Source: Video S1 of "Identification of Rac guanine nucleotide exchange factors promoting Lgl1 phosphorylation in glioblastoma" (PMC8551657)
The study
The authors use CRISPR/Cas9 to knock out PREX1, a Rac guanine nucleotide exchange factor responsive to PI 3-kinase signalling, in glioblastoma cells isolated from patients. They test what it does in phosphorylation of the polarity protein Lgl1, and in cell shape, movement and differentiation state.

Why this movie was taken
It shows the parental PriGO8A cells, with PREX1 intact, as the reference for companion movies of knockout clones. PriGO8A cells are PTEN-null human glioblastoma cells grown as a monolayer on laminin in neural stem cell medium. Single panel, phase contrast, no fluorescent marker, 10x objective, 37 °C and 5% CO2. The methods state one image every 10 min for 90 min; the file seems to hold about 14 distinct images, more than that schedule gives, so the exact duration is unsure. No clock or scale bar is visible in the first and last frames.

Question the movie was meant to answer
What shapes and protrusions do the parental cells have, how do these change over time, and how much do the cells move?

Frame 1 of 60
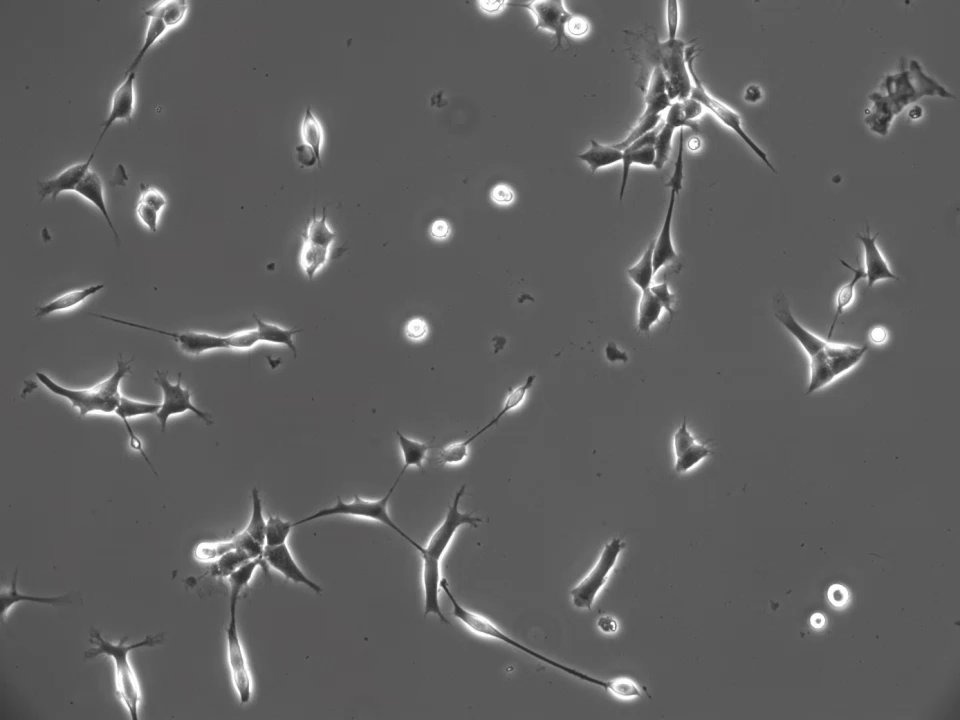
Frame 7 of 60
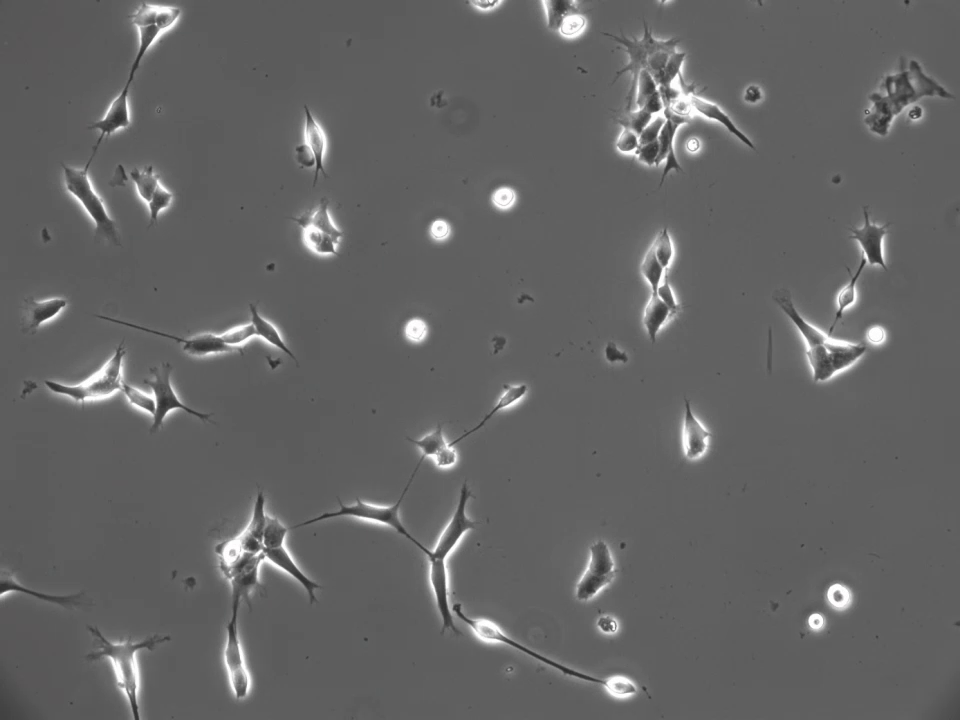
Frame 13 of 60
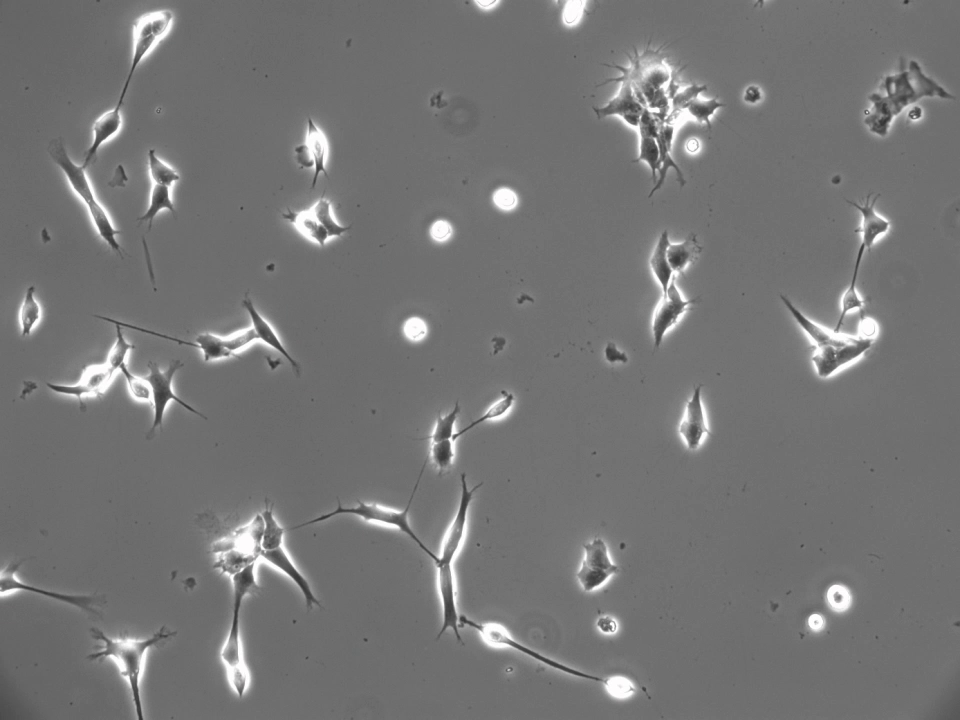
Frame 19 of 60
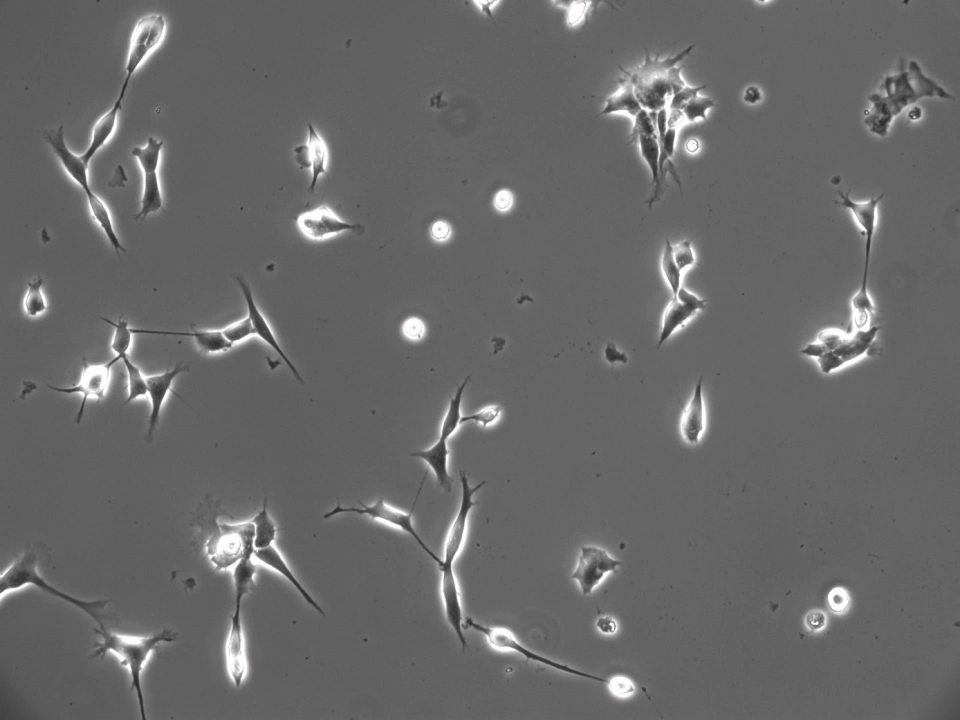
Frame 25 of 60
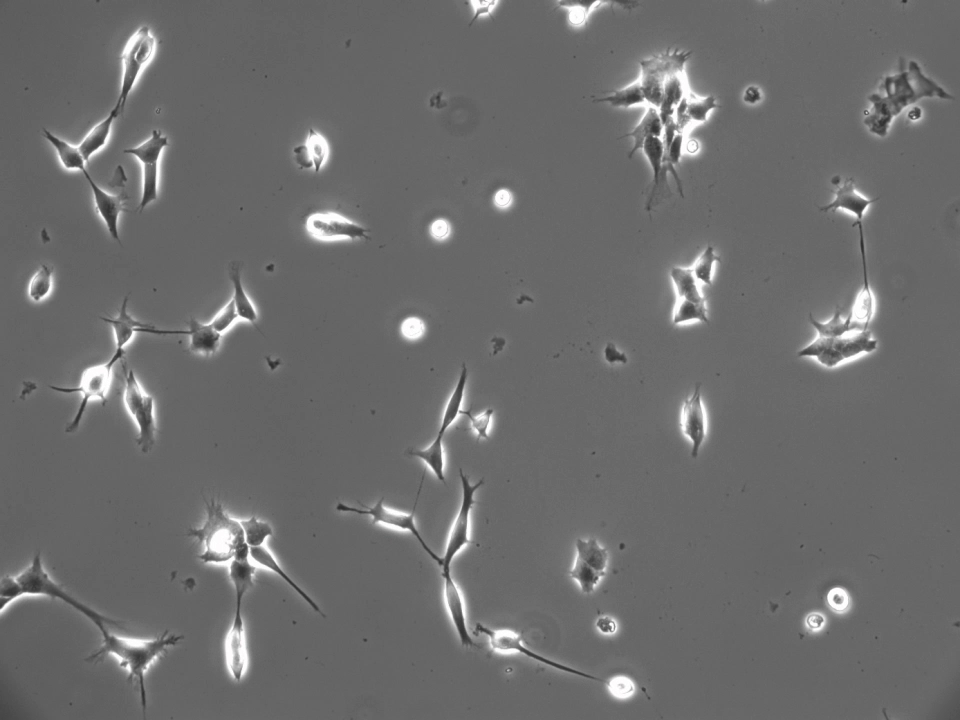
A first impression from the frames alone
A cell attaches part-way along another cell's anchored process, which becomes a bent, lasting bridge. Frames show the long process in place from frame 1, with its tip almost fixed. A chain cell touches its shaft by frame 13 and has its body against it by frame 19. It leaves its own chain by frame 31. The shaft then thickens into a curved cord between two bodies, and a pointed end near the original tip site still projects beyond the captured cell to frame 55. Overlap means this later tip may belong to the captured cell. It is established that glioma cells make long processes and tumour microtubes that link cells. Inference: an anchored process may act as a track or docking cable that recruits cells from other groups, with the load carried at mid-shaft. Chance collision is the simpler alternative.

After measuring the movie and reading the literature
Crawling cell hooks and drags another cell's process
In one event, a brain tumour cell crawling across a long thin process of another cell group seems to stick to it part-way along, parts from its own group, keeps going the same way, and the process becomes a bent cord that still reaches back to nearly the same end point more than an hour later.

What could not be tested comes first. There is no label to prove whose membrane forms the later cord, and no measure of adhesion or force. Untouched processes were not measured as a control for bending. This is one event in one parental movie.

The event itself is there. A trio of PriGO8A cells holds out a long, straight, thin process. The movie has ten distinct images, ten minutes apart by the stated schedule. In the third image a cell from the chain below touches the process from the side, about 41 um from its tip and 145 um from its root. In the fourth its body lies on the shaft; by the sixth it has parted from its chain.

The shaft's shape favours attachment over overlap. It is straight to within about 3 um until first contact, then bends 13-14 um towards the old chain, and later 17-22 um to the opposite side. The reversal comes about one image after the cell has crossed: at frame 31 the body is already above the shaft, yet the shaft is nearly straight and still bowed downward. At frame 49 the dark cord runs unbroken beneath the cell, separated by a bright gap; at frame 55 this is weaker, at 31 and 43 faint, and at 37 not visible. The outer tip moves smoothly throughout. A new protrusion from the captured cell therefore remains a serious rival (about 20%).

Three details need correction. The tip is steady sideways but creeps about 30 um towards its root. The widening peaks at frame 43 and then goes, though the shaft stays darker. The leftmost trio cell separates, and the cord then runs into its neighbour.

The proposed function is weaker than the event. The cell was already moving upwards at 30-45 um per ten minutes before contact, kept that heading without speeding up, and travelled about 113 um across but only 38 um along the shaft (positions by eye). Chance encounter followed by adhesion and drag explains this at about 70%; adhesion and drag are inferred.

Elsewhere the same event was found in 0 of 5 movies and a related one in 1 of 5: in clone 18 a process lands on the flank of an elongate cell and the cord bends from 175 to 149 degrees, where movement of the lower cell could also explain it. The search was incomplete.

The passages read and Figs. 4 and 5 do not mention the event. Glioblastoma cells are known to move along tumour microtubes, and axons to adhere and pull on each other through their shafts. What remains is a single example of sideways capture.

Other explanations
(1) The later cord or outer tip is wholly or partly a new protrusion of the captured cell, about 20%. For: at f25 that cell puts a tapering protrusion along the shaft, which may explain the transient thickening; no cord is visible beneath the cell at f37 and it is faint at f31 and f43. Against: the tip position is continuous at every time point; the cord is unbroken and apart from the body at f49. Two-colour labelling is needed.

(2) Process acts as a recruiting cable or track, about 5%. For: the cell reaches it, leaves its chain and stays. Against: already heading that way, about three times more movement across than along, no speeding up. Recruitment needs an encounter count that one event cannot give.

(3) Bending caused mainly by movement of the root cells or the cord's own contraction, under 5%. For: the root rises about 40 px and changes partner. Against: a root shift with a held tip would leave a straight line, not a kink at the cell.

(4) Optical overlap without adhesion, under 5%. Against: deflections of 13-22 um and reversal after crossing. For: the near-straight shaft at f31 with the cell beside it.

(5) Drift or repeated frames: excluded; drift under 2.5 px, and repeats only reduce the sample to 10 images.

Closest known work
NEAREST: PMC12916726 (opened, passages): time-lapse of glioblastoma cells migrating along tumour microtubes, faster and straighter than free cells. Same: glioblastoma cell bodies mechanically using other cells' long processes. Differs: movement along tubes between spheres; here one cell crosses a free-ended process and the shaft bends with it. What is left as new is only that geometry: side capture and sideways drag.

PMC5478281 (opened, passages): axons interact through their shafts, zipper by adhesion against tension; lateral protrusions attach to nearby axons and pull on them; shafts deflect when pulled by a probe. Same: mid-shaft adhesion and bending. Differs: axons, not tumour cell bodies.

PMC9103681 (opened, passages): tumour microtube networks and their collapse on mDia agonism; no side-docking in the passages seen.

PMC11599137 (opened, passages): tumour-tumour connections and shape dynamics of glioblastoma stem cells; no such event in the passages seen.

PMC8843091 and PMC10937189 (found, not opened): neurite zippering and N-cadherin in glioma migration; leads only.

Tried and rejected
Drift correction in a check had the wrong sign; redone in a check, whose tip values are used. Automatic tip at f1 (74.8, 308.8) is off the visible tip and was discarded. Lasting widening of the inner shaft was rejected (back to 2.2 px), although its contrast stays higher. Track-following was rejected from displacement. My earlier wording that the bend simply follows the cell was narrowed, because f31 does not fit it. A parental versus knockout frequency comparison was not attempted: one movie per line was opened, fields are crowded, and contacts cannot be scored reliably without labels. Straightness of untouched processes over time was not measured as a control.

